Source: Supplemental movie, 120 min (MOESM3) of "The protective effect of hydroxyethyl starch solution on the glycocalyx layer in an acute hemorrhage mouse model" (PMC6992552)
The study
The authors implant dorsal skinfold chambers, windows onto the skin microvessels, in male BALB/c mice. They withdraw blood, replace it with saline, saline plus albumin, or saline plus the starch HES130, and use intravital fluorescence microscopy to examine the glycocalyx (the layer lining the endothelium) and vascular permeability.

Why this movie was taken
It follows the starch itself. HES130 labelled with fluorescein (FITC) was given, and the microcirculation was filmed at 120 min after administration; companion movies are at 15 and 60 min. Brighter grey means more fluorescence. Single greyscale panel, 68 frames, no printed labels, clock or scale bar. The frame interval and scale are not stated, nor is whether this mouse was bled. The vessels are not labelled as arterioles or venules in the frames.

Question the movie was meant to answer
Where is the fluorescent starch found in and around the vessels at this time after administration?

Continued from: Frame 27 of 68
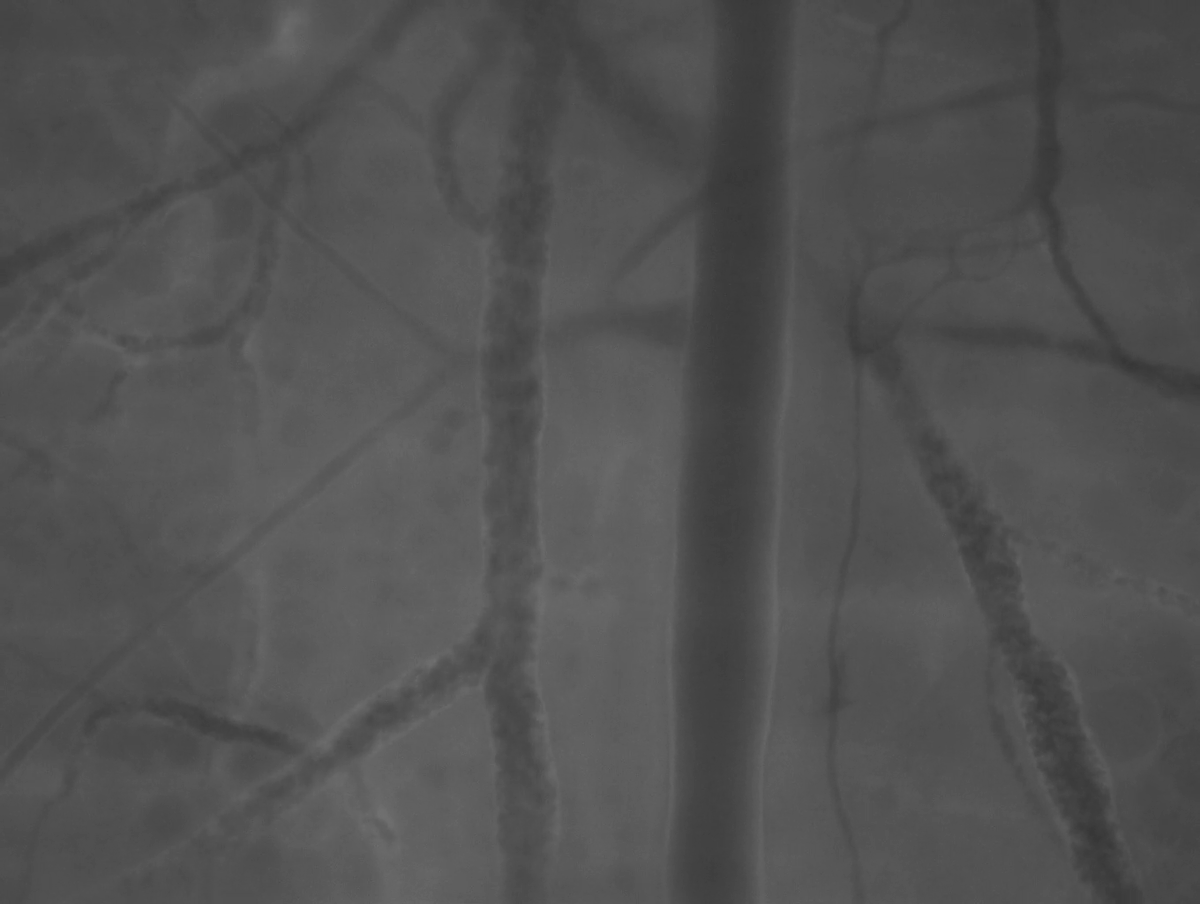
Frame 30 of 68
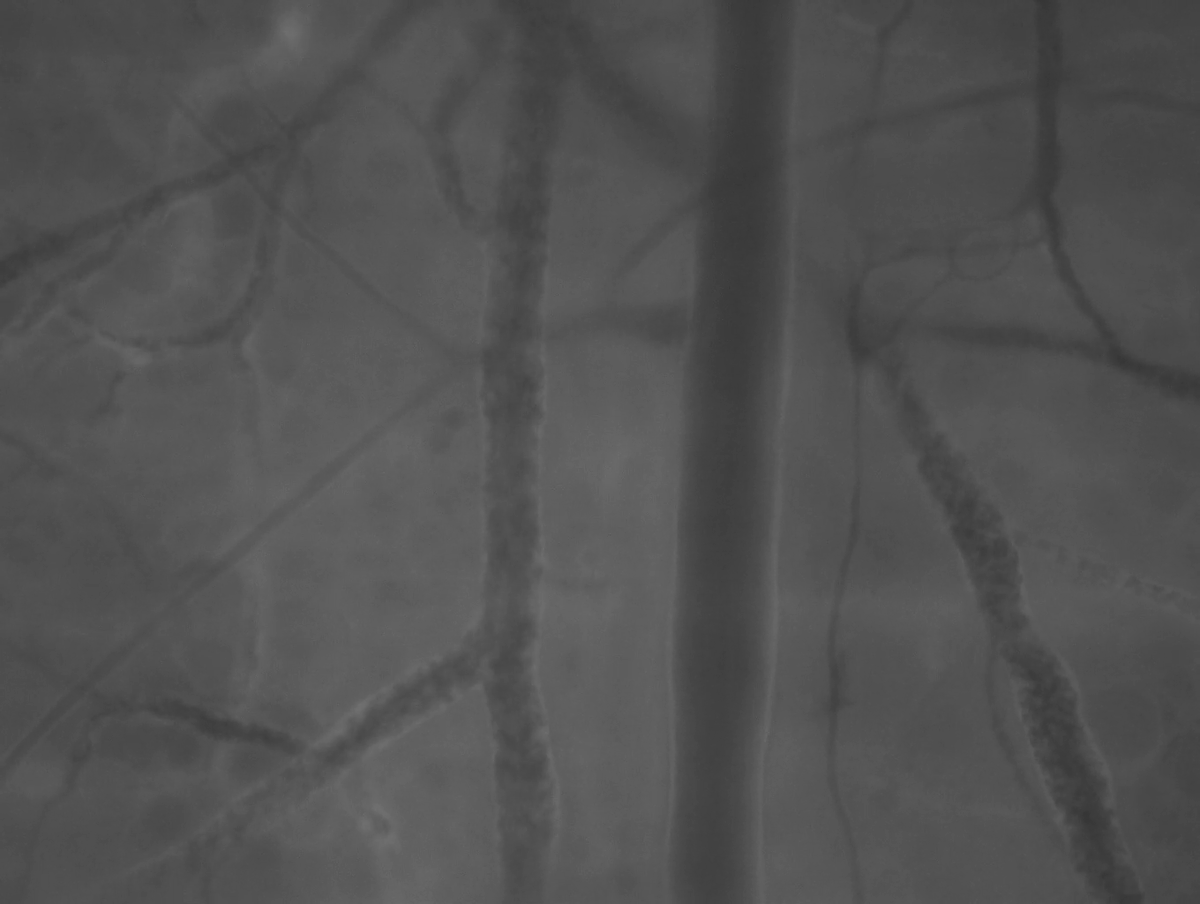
Red cells have thinned out in several of the narrow feeders, while the larger vessels keep their calibre. The short side branch of the central venule loses its spaced dark spots and becomes a faint line. One short dark segment then appears beside the main lumen and is gone by the current frame, as expected when a small cell group crosses a mostly plasma-filled capillary and empties into the venule.

The upper loop pales briefly and then refills to its junction. The small vessel feeding the oblique branch is palest round its far bend, where a cell-poor stretch is passing slowly. The curved capillary changes from a clumped column to a thinner, smoother one, with a pale strip along part of its outer edge. The strip entered from the capillary's upstream end and advances with the red cells, which suggests a plasma-rich pocket in which circulating starch would add signal; a passing leukocyte is possible, but a fixed wall deposit would not travel.

Neither the margins of the larger vessels nor the tissue signal brightens progressively, so this interval gives no evidence of new leakage.

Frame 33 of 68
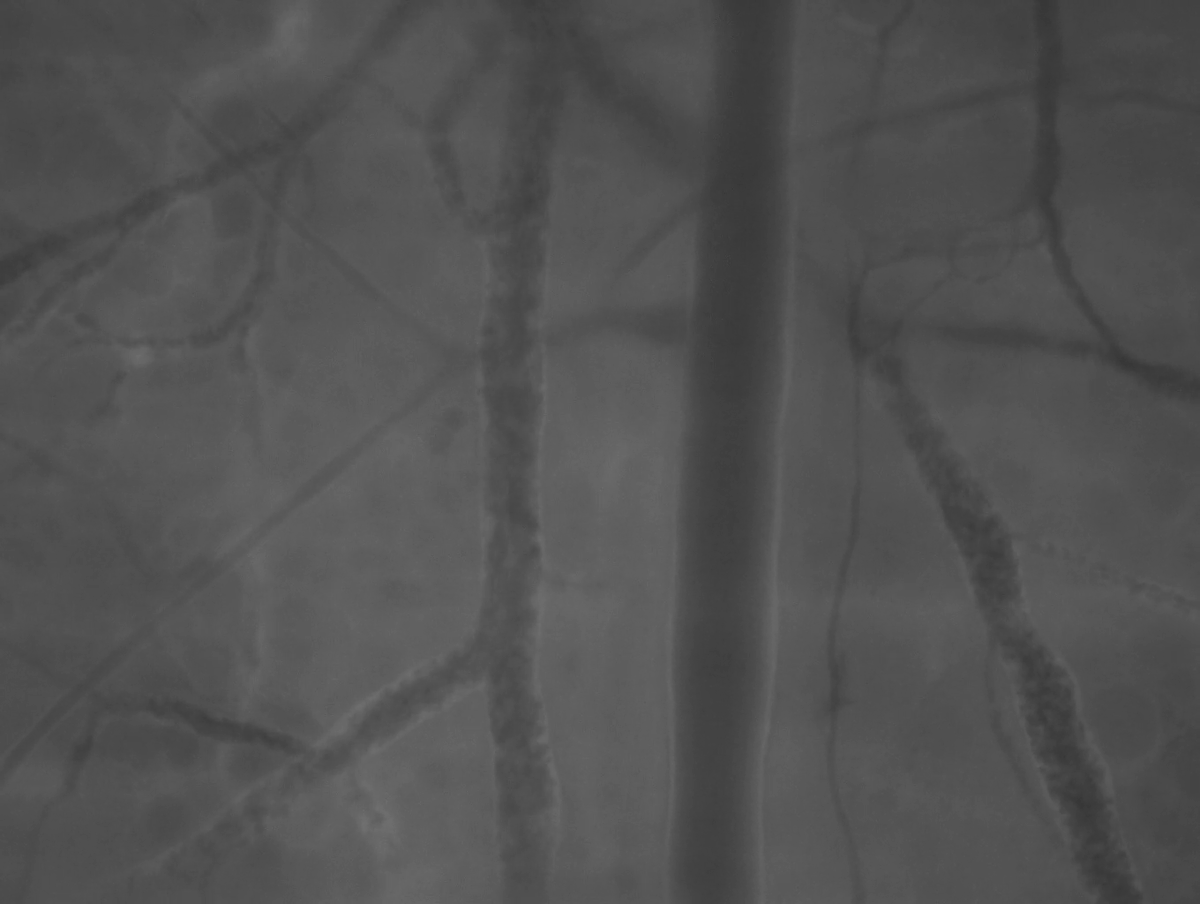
Cell-poor stretches are still travelling through some small vessels while others refill, again with little sign of coordination. The curved capillary's smooth, narrow column breaks into separate dark units, so its cells are arriving in groups. The pale strip along its outer edge has moved downstream and gathered into a compact bright spot on the outside of the bend, clearly brighter than before. Its travel with the cells argues for labelled plasma or a leukocyte rather than fixed wall label. The upper loop's column broadens and becomes clumpier, while the short side branch remains mostly a faint line.

At the confluence, the oblique branch's dark column first stops short of a paler mouth, then curves continuously into the shared lumen, as its inflow does. A pale streak returns just above the crotch by the current frame, beside a dark clump at the opposite wall, where plasma between the two joining streams would lie.

The larger vessels' calibre, their margins and the tissue signal show no lasting change, so no new starch leakage is evident.

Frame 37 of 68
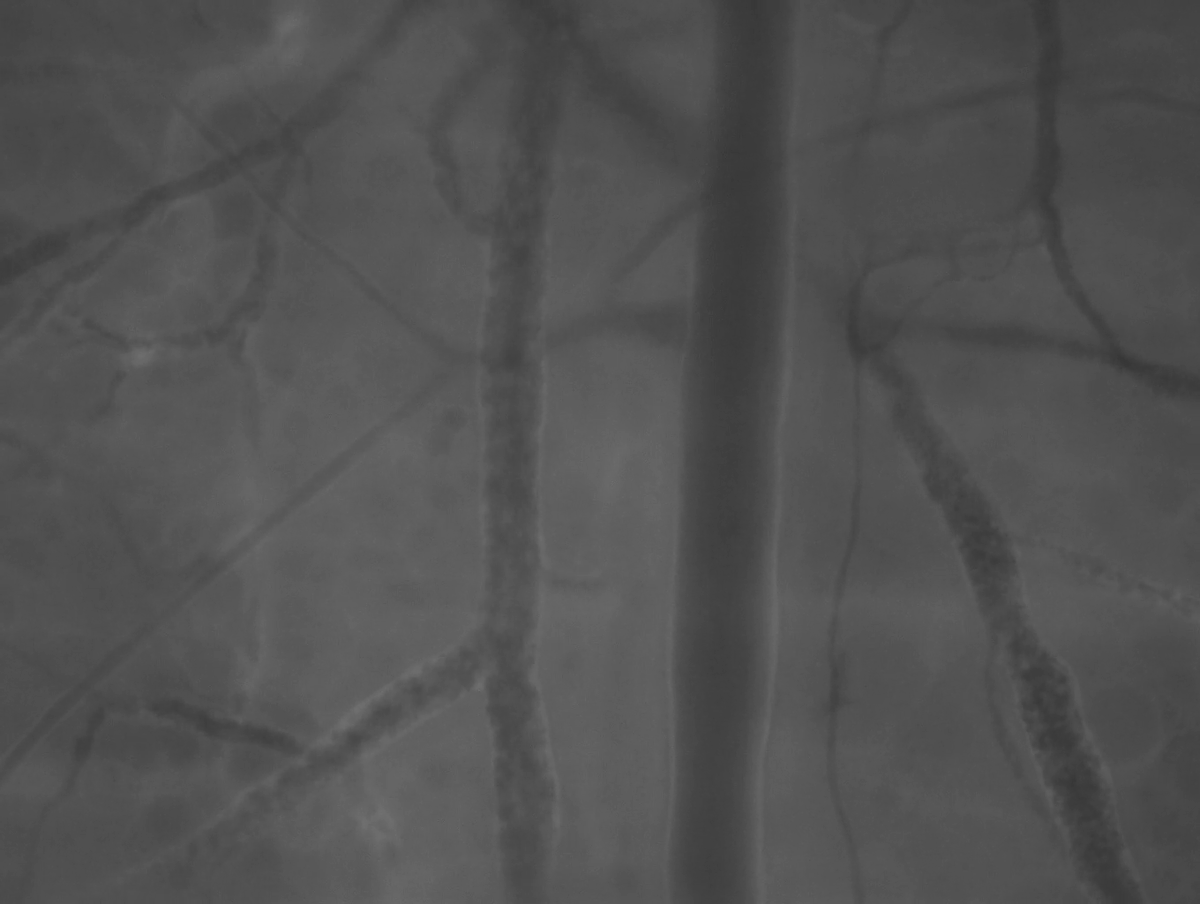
Red cells are being redistributed again among the small vessels, without any sustained change in the vessels themselves. The oblique branch's blood breaks into coarser dark clumps with paler gaps toward its mouth, while its farther, upstream stretch stays relatively darker. In the small vessel, the cell-poor stretch has moved inward past the far bend and dark cells are refilling behind it, so the column is pale just inside the bend and dark on both sides. The gap therefore travels with a slow stream toward the oblique branch.

The upper loop thins to a narrower, beaded column, whereas the short side branch regains a short dark segment next to the central venule. These opposite changes fit independent, intermittent capillary delivery rather than a network-wide change in flow.

The pale edge at the crotch shows more clearly as the cell pattern shifts, again consistent with a plasma-rich margin, though wall label or refraction remains possible. The tissue holds still, with no spreading signal around the vessels, so this interval gives no evidence of new starch leakage.

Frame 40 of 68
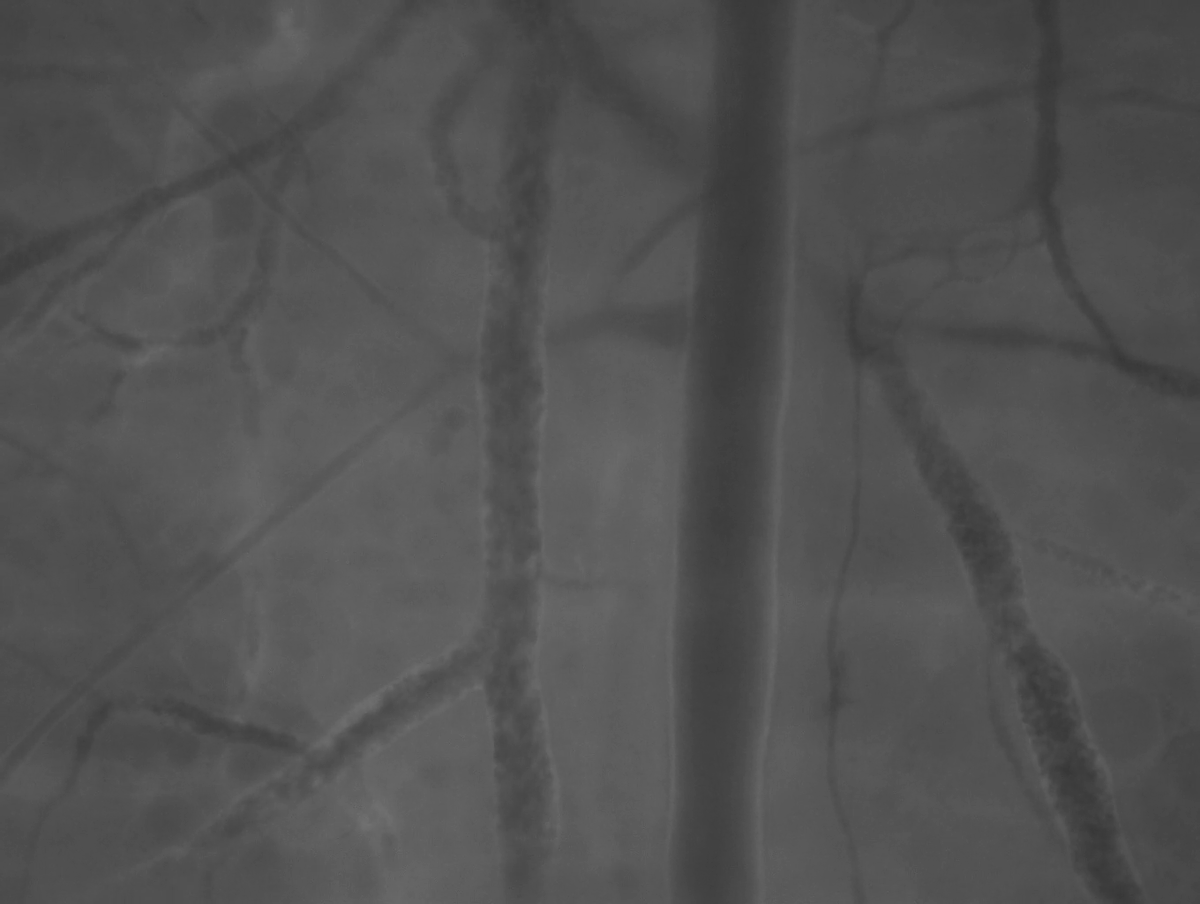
Red cells are filling the small vessel more completely behind its cell-poor stretch, and the oblique branch regains cells at the same time. The small vessel now runs dark round its far bend. From its junction toward the central venule, the oblique branch's coarse clumps merge into a nearly continuous dark column, while its farther, upstream stretch is pale and broken. The small vessel does drain into the branch here, so it adds cells at this step. But its cells move at only about a fifth of the branch's pace in a narrower channel, so it can supply only a small share; much of the difference probably reflects cell-rich and cell-poor stretches passing down the branch itself.

The upper loop becomes smoother and less beaded. The curved capillary's column also becomes more continuous as its bright spot dims and slides on downstream, again tying that brightness to passing contents. Vessel calibre and tissue signal hold, so no new starch leakage is evident.

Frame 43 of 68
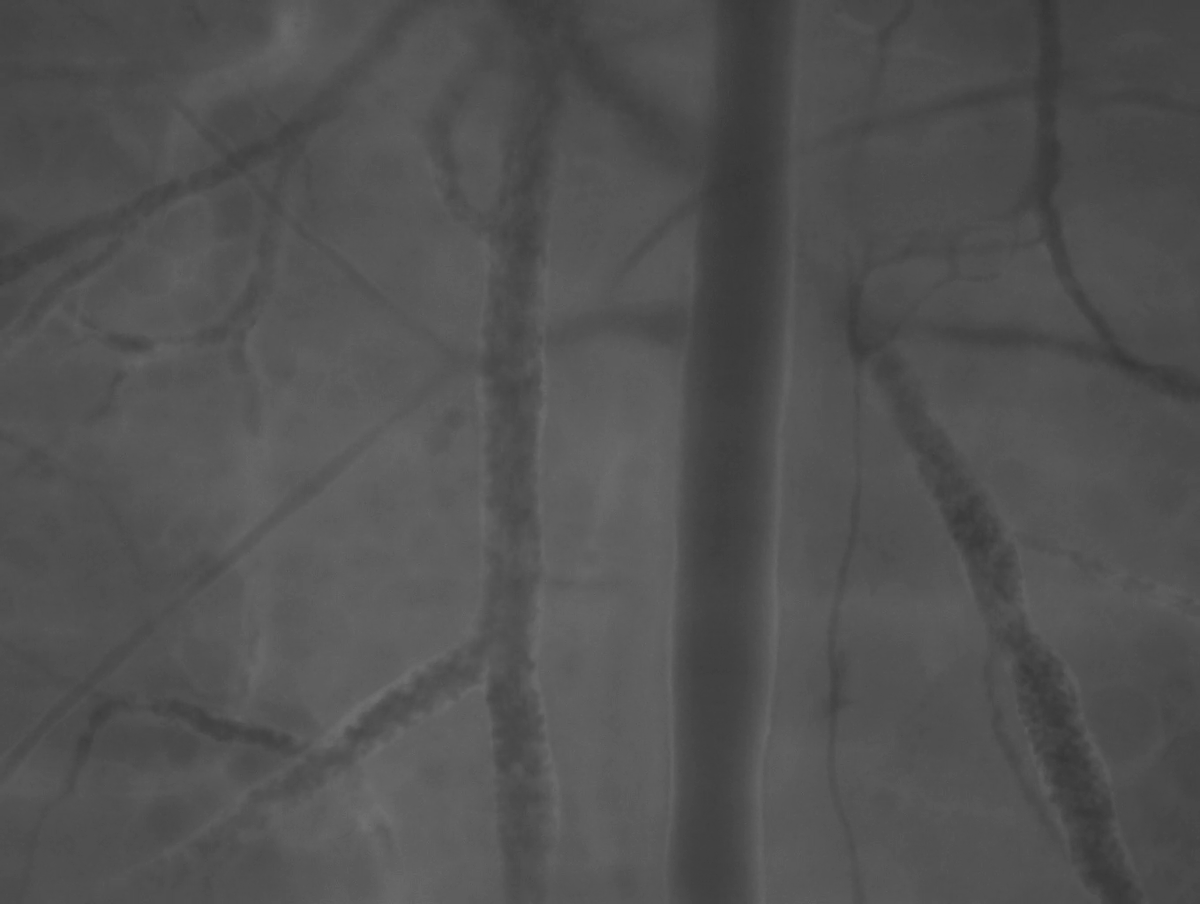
Red cells are now reaching the oblique branch's outflow from both of its inflows more evenly, while the narrow channels thin again. The upstream stretch beyond the small vessel's junction has refilled with clumped cells although the small vessel stays dark. The step in darkness at that junction was therefore transient, set largely by what the branch itself carries.

At the larger confluence, the oblique branch and the central venule below the crotch both hold dense, coarse cells, yet the lumen just above stays paler and briefly looks smoother. Combined flow speeding up in the shared outlet could blur its cells, but a passing plasma-rich stretch or lumen shape would also fit.

The upper loop becomes beaded and broken, the curved capillary keeps one compact dark segment, and its bright spot has largely gone from the bend, again tying that brightness to cell traffic. Pale vessel margins persist without spreading, so no new starch leakage is evident.

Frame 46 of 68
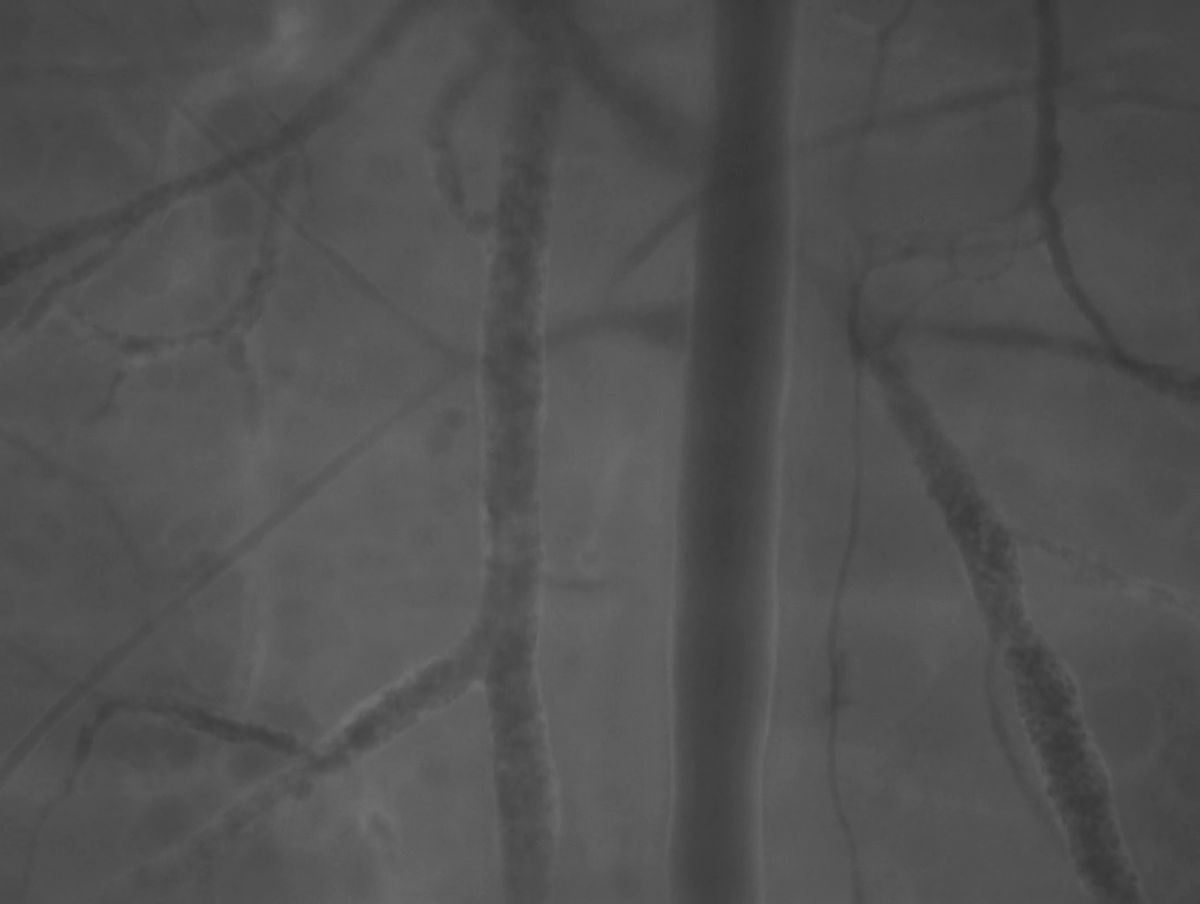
Red cells are again unevenly shared along the oblique branch, and the step in its darkness has returned. Its upstream stretch beyond the small vessel's junction becomes pale and broken, while the small vessel carries a smooth column that is darker round its far bend, and the branch from the junction toward the central venule stays dark. A cell-poor stretch is probably coming down the branch, with the small vessel adding its slow trickle of cells below it.

In the shared lumen, a pale patch appears against the wall above the crotch, probably a plasma-rich pocket. Across from it, the short side branch regains a dark segment at its mouth. The upper loop darkens near its junction, while the curved capillary's compact segment gives way to thin beads.

The pale edge along the oblique branch widens where its cells lie farther from the wall, as a plasma sleeve would, but wall label or refraction may contribute. No signal spreads into the tissue.

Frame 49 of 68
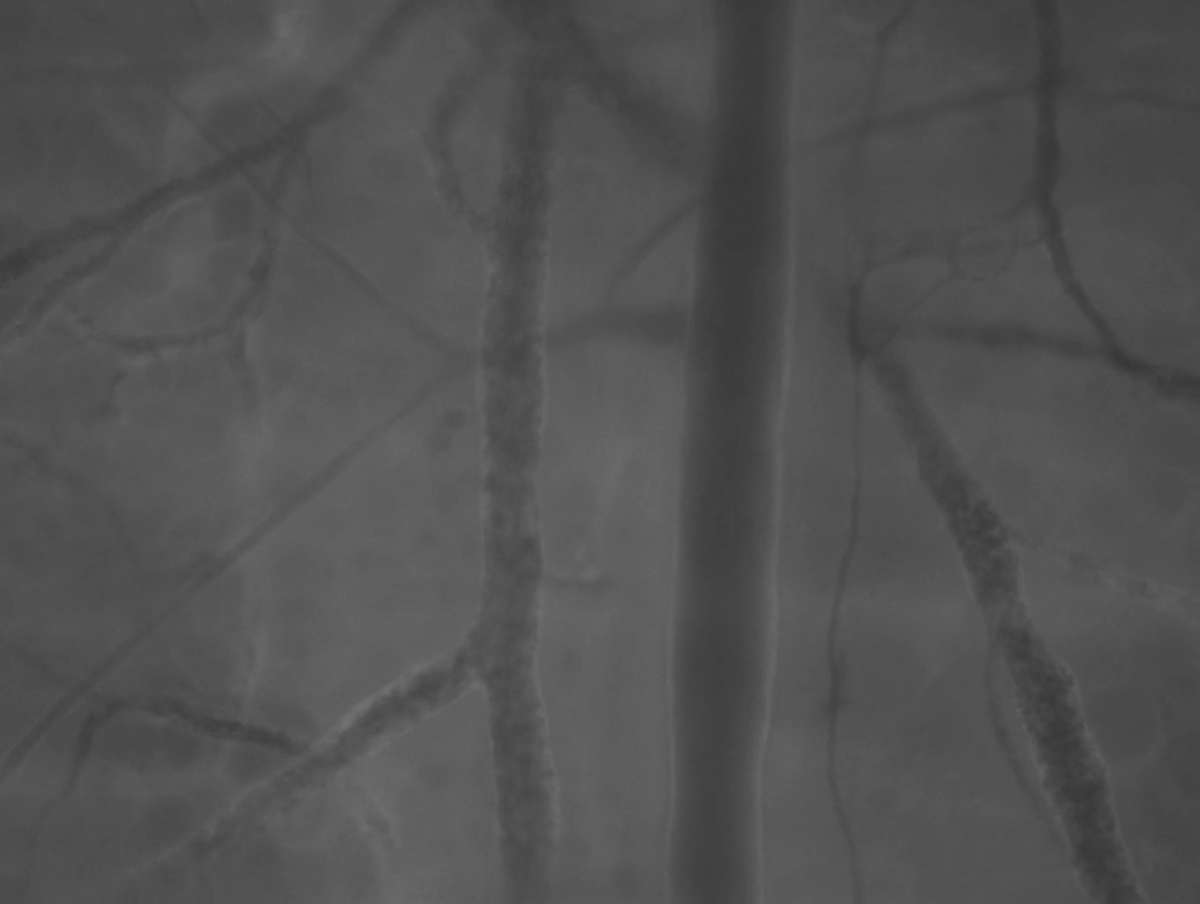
Red cells are refilling the oblique branch upstream of the small vessel's junction, so the step in darkness there fades again. That stretch now holds a fairly continuous column, and a pale strip along the wall separates it from the small vessel's dark tip. Fewer cells are probably crossing the mouth, with plasma lying between, although wall label or refraction may add to the strip. The step therefore tracks changing cell loads arriving down the branch rather than a fixed property of the junction.

The short side branch darkens first, then pales as a dark clump appears at its mouth in the central venule. The branch's cells move toward that vessel, so this order fits a group being delivered, although a clump passing in the main stream remains possible. The upper loop pales near its junction, and the fine vessel beside the widest one keeps an unbroken thin column.

Calibres hold and the tissue signal does not spread, so this traffic still gives no evidence of new starch leakage.

